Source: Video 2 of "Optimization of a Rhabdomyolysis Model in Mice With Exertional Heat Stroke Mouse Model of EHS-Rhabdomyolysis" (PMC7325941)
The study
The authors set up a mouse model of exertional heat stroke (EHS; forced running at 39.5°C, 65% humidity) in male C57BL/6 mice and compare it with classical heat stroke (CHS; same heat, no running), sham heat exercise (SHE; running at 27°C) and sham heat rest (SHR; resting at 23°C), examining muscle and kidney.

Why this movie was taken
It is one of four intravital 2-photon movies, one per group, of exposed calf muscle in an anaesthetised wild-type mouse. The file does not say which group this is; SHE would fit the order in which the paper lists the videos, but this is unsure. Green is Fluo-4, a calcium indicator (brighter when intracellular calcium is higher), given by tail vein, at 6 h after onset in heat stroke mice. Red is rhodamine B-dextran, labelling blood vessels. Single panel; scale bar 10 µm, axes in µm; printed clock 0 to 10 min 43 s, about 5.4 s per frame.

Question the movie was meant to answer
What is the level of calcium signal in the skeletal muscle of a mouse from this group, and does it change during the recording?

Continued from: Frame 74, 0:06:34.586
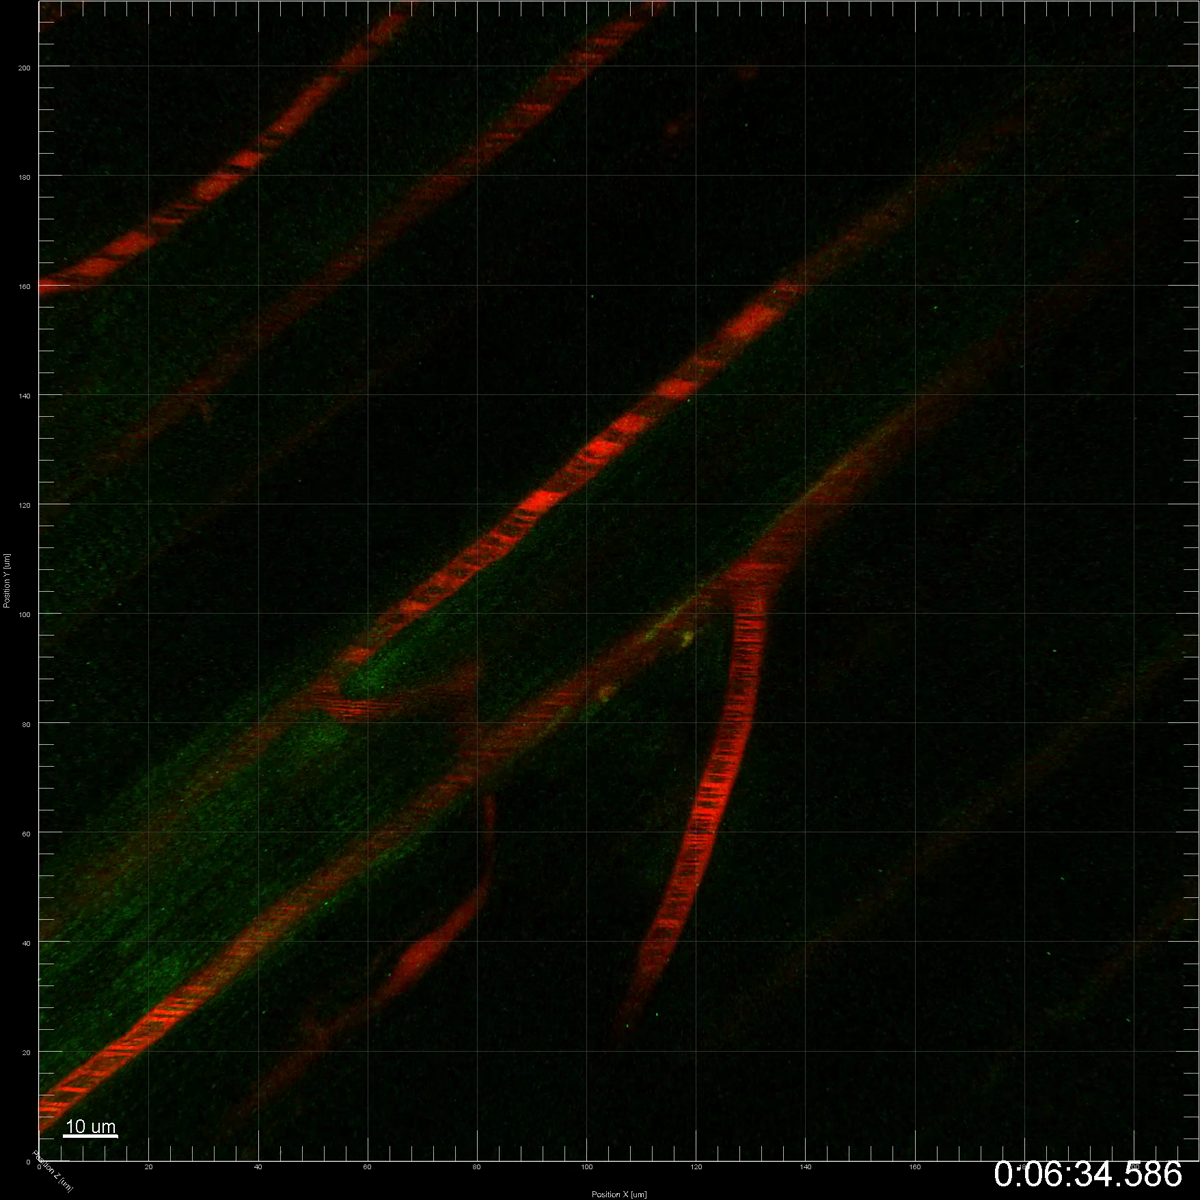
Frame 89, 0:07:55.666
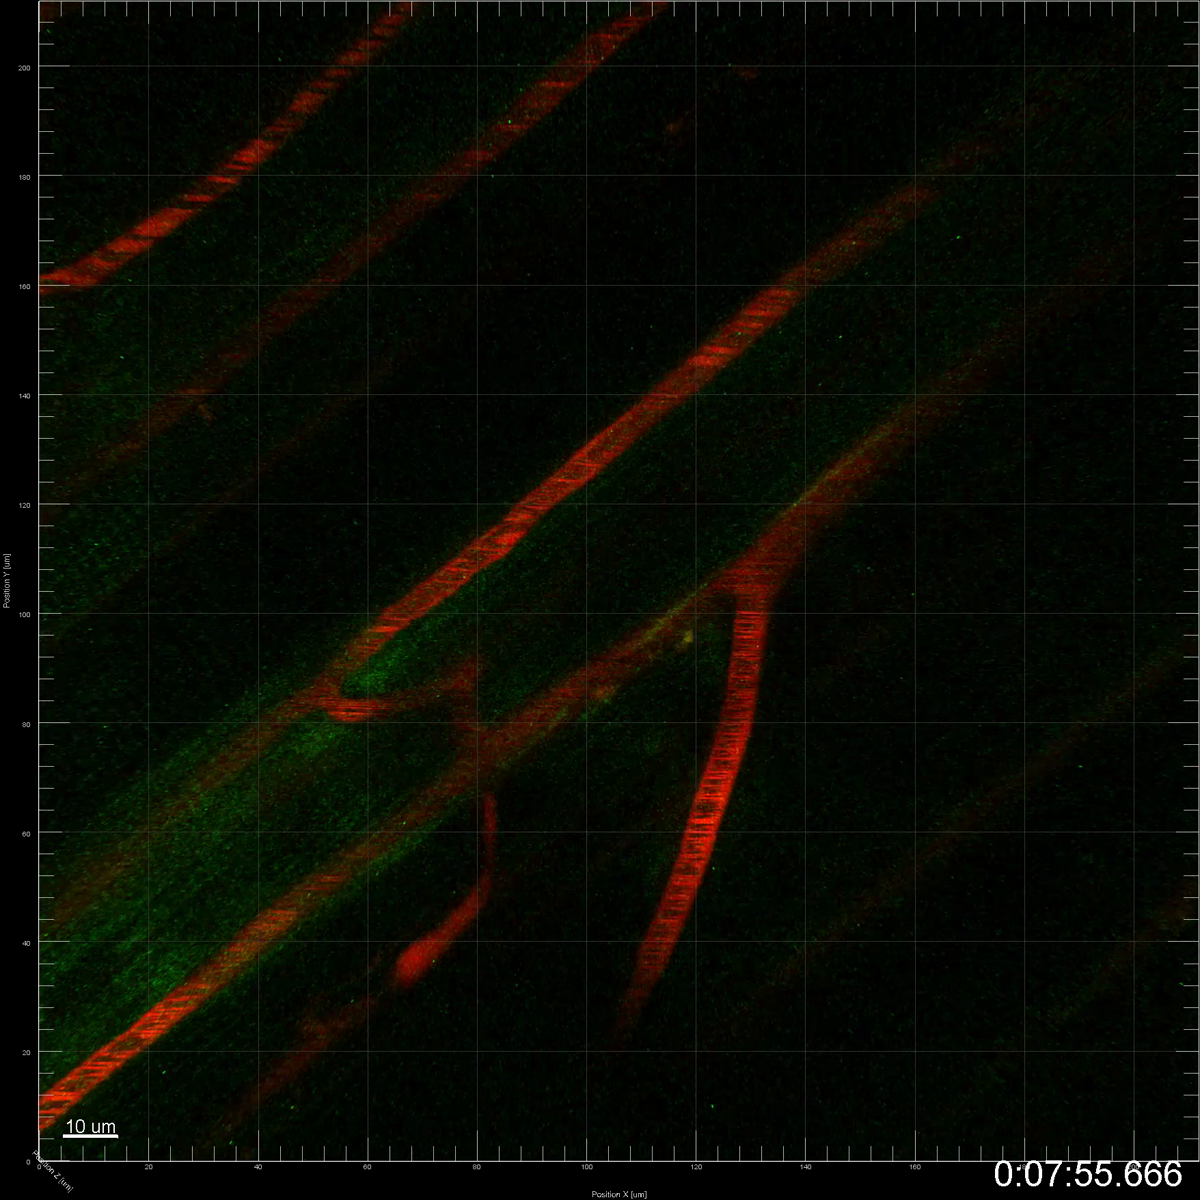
The steep side branch and the lower capillary now repeatedly share the same bursts of packed cells and plasma. At 6:56, 7:07, 7:17, 7:28 and 7:39 a short dark run beside bright plasma crosses the side branch, and the lower capillary shows the matching sequence on nearly the same scan lines. The two vessels meet at a branch point, so one stream of blood evidently passes through both quickly. A dark run could be a train of red cells, perhaps queued behind a slower leukocyte with a plasma gap ahead of it, but no cell type can be read here.

Until about 7:28 the central capillary carries red cells separated by clear plasma gaps. By 7:44 to 7:55 it, the lower capillary and the side branch are all finely striped, and the upper capillary's shadows are closer too. Faster flow, a denser supply of cells, or both could explain this, perhaps through a common upstream influence, though chance remains possible.

The thin connecting capillary ends with a brighter, blunt-ended plasma segment beside a darker stretch. A red cell or slight refocusing could cause this, so its flow stays unresolved.

Fluo-4 in the brighter fibre keeps climbing slowly, to about 25% above its starting display level, without spreading to the darkest fibres.

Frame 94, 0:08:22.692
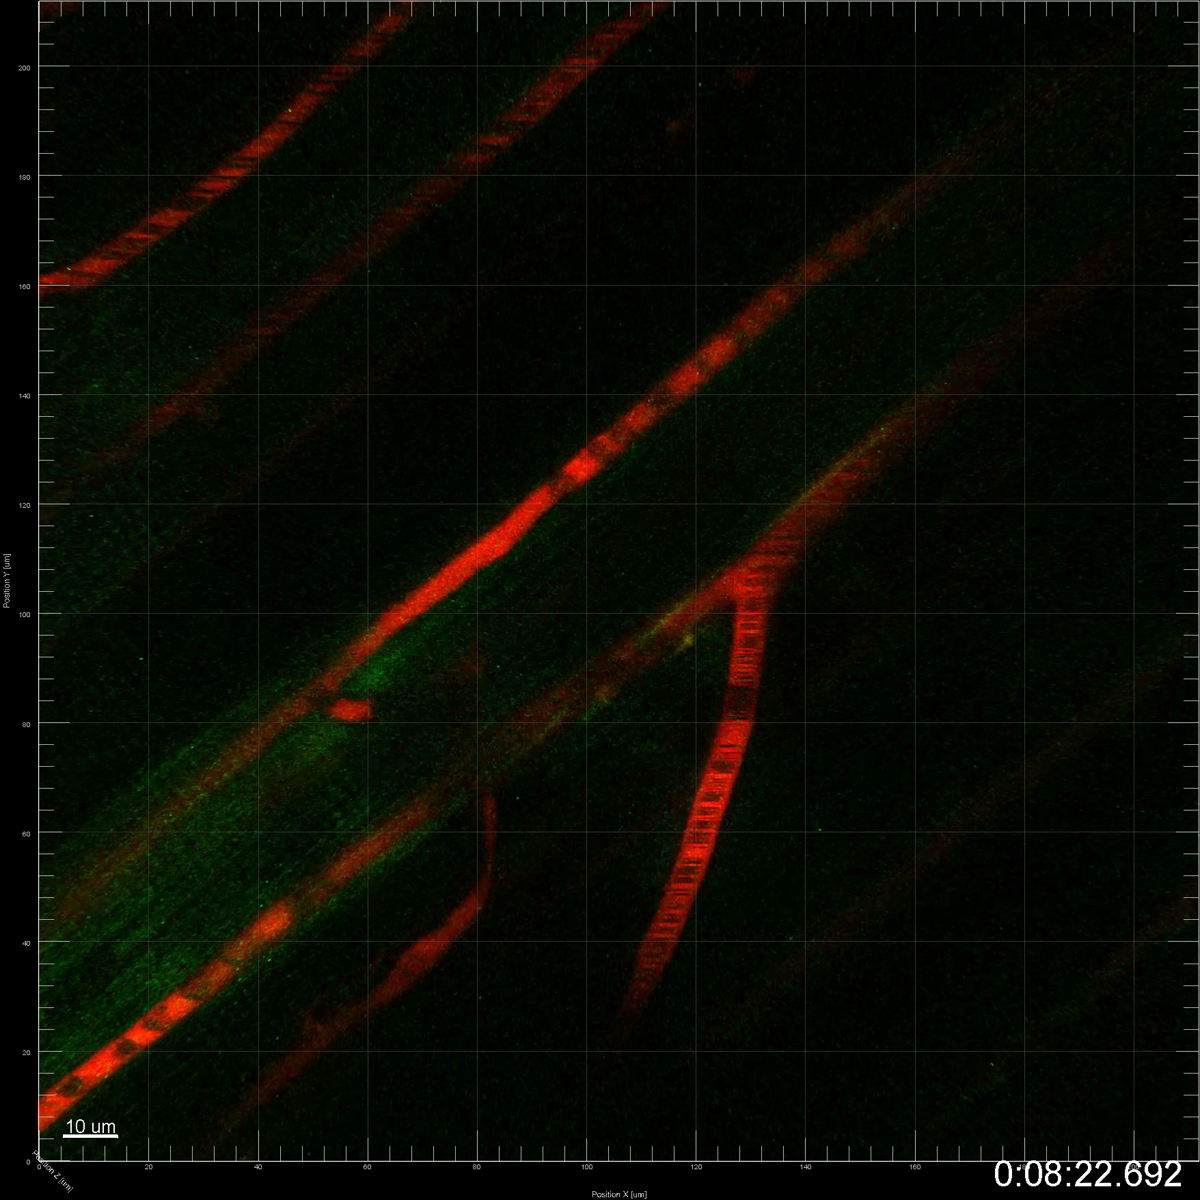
Blood flow appears to slow sharply in one part of the capillary network while the fibres keep their calcium low. Through 8:17 the central capillary carries slanted, streaked cells. At 8:22 it holds smooth plasma and compact, cell-sized gaps, and the lower capillary beyond the cross-branch shows the same gaps. Red cells keep such shapes only when they barely move during the scan, so both are probably slow or briefly stalled. The cross-branch keeps only a blunt plug of plasma near the central junction; the rest is dark, perhaps packed with cells. The upper capillaries and the steep side branch stay striped, so perfusion has not stopped everywhere. A leukocyte or cell cluster lodged nearby, or altered pressure across these connected vessels, could explain this.

The thin connecting capillary loses its blunt plasma edge by 8:12, which suggests that its contents move, though refocusing remains possible.

Fluo-4 near the branch point is unchanged, so slowing has not visibly disturbed calcium, but one scan is too brief to test that.

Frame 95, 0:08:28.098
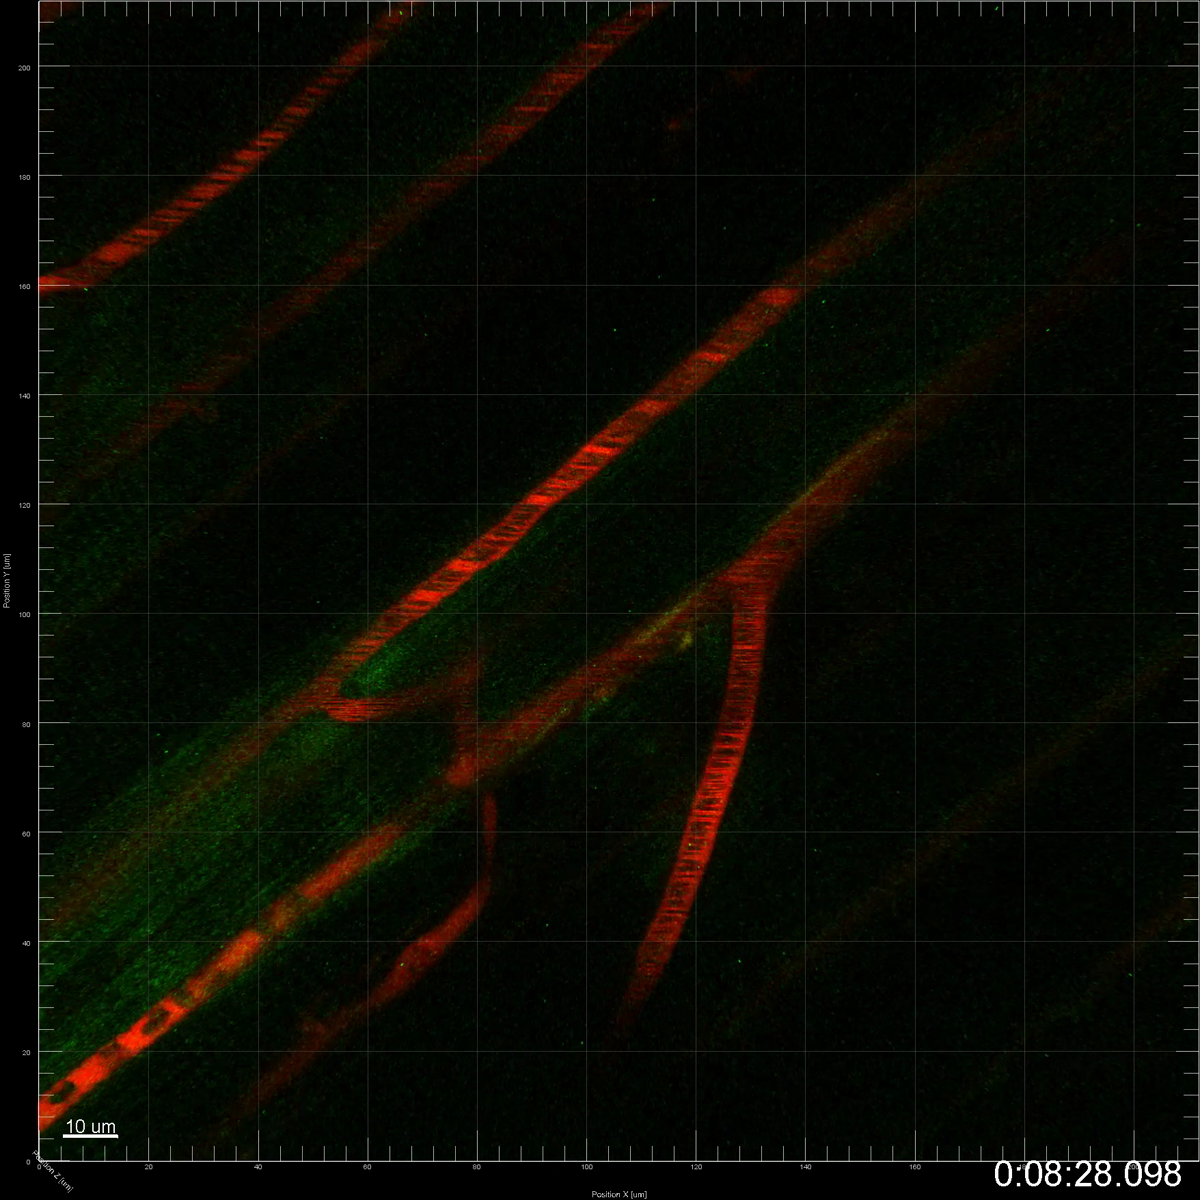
Flow resumes in part of the slowed network, while the lower capillary beyond the cross-branch stays sluggish. Within one scan, the central capillary replaces its compact gaps and smooth plasma with slanted cell streaks. The cross-branch, dark a moment ago except for a plasma plug, again carries finely streaked blood along its visible length. A lasting block in either vessel is therefore unlikely, and any packed cells in the cross-branch have probably cleared.

The lower capillary now behaves differently on the two sides of that junction. Toward the steep side branch it is faintly streaked, but on the other side it holds blurred plasma segments and sharply outlined, cell-sized gaps. The gaps have been rearranged, so the cells there probably creep rather than sit fully stalled. Blood may be bypassing this segment through the cross-branch because of resistance farther along it, but no plug is visible and flow direction is unknown.

Fluo-4 near the branch point stays low, so about 5 s of uneven flow has not visibly disturbed calcium.

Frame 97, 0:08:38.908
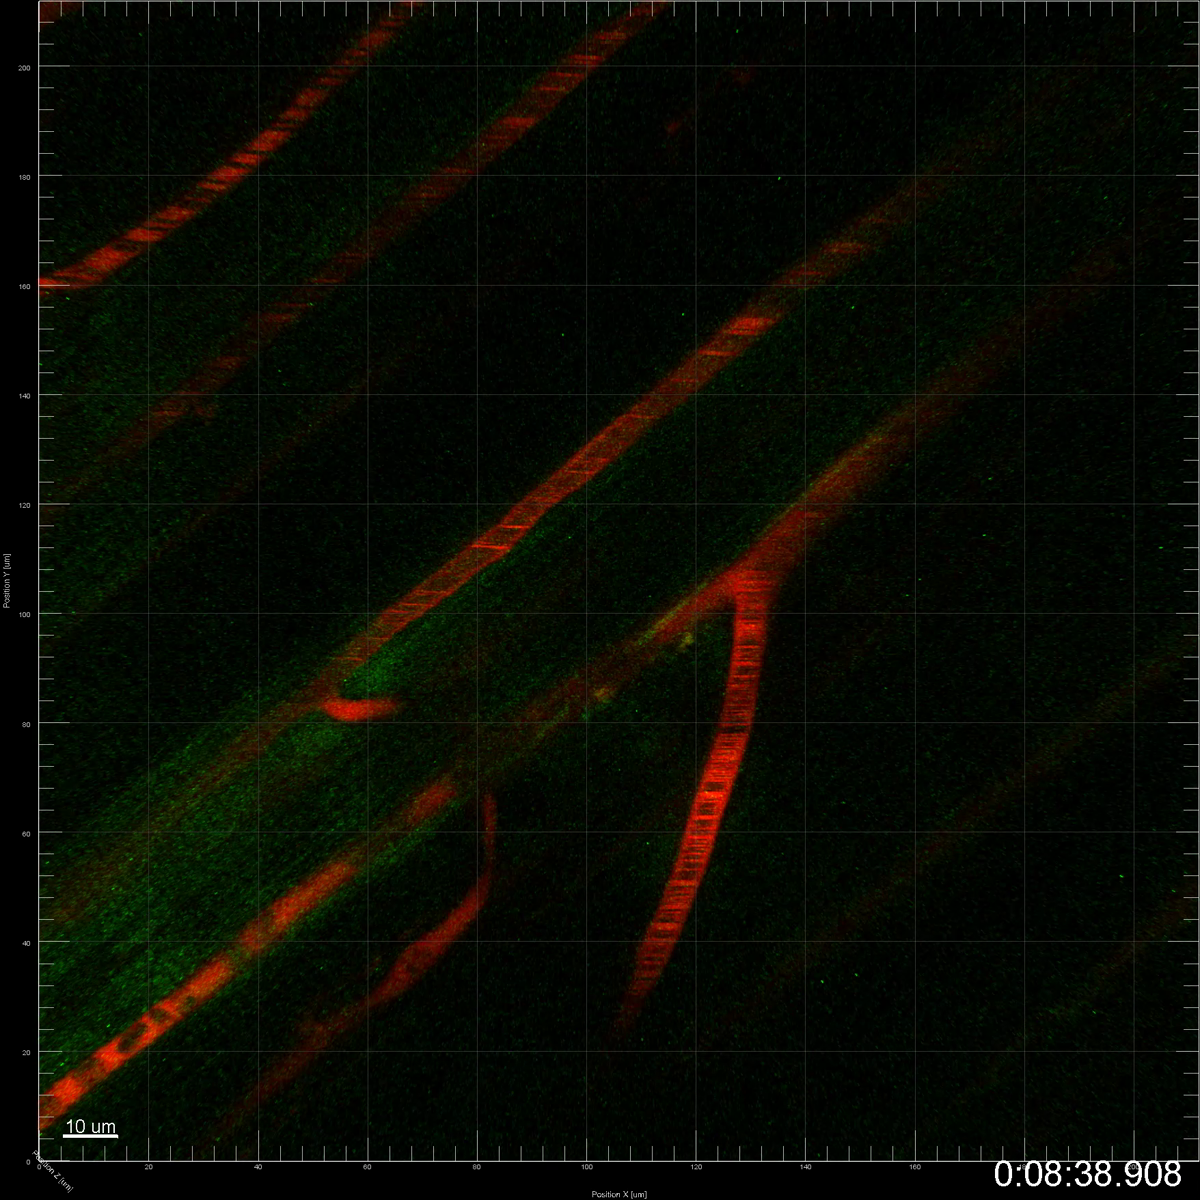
Flow falters again in the cross-branch, so the clearing I inferred one note ago was only temporary. Fine cell streaks persist there at 8:33, but by 8:38 a short, smooth plasma plug sits at the central junction and the rest is dark, much as at 8:22. The lower capillary between the cross-branch and steep side branch also loses most of its dextran signal. Red cells have probably packed into both segments and displaced plasma, though a focus shift could contribute. Beyond the junction, plasma segments and cell-sized gaps rearrange at each scan, so cells there still creep.

This time the central capillary keeps fine slanted shadows and the steep side branch stays striped, so the trouble is confined to the link and the lower vessel. Recurrence at the same site favours intermittent obstruction or a weak pressure difference across the link; no lodged leukocyte is visible.

Fluo-4 near the branch point shows no rise or wave, so calcium remains steady through this second slowing.

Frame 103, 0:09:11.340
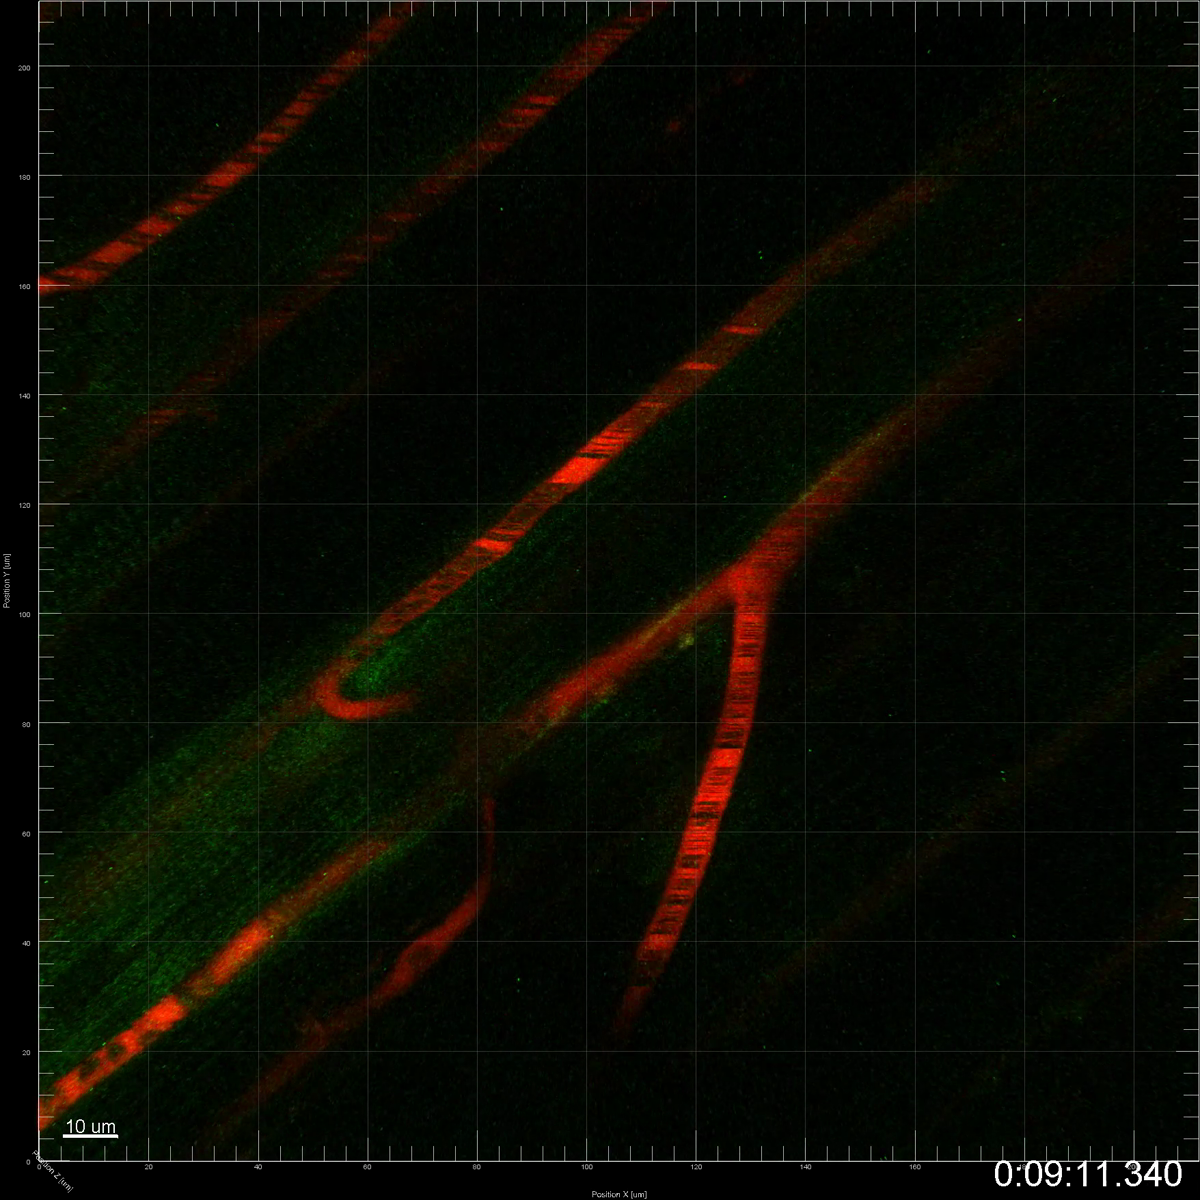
Blood in the lower capillary is now nearly stalled but still creeping, slowly enough to follow between scans for the first time. A bright plasma segment beyond the cross-branch moves roughly 15–20 µm farther from it over 32 s, mostly in the first half, or about half a micrometre per second. In resting rat muscle, capillary red cells average about 240 µm/s [PMC8087980]. Behind it, dextran-rich plasma advances from the steep side-branch junction toward the cross-branch, refilling the section that had gone dark. The shared direction favours slow displacement of packed cells over refocusing.

The cross-branch keeps its smooth plasma plug in every scan, so this stall has lasted about half a minute. By the end, plasma joins the plug to the central capillary, but no streaming cells return. The central and steep side branches stay striped, so their blood probably bypasses the stagnant link. A weak pressure difference or an obstruction out of view could explain this.

Fluo-4 near the branch point does not change beyond scan noise, so the fibres show no calcium response to this longer local slowing.

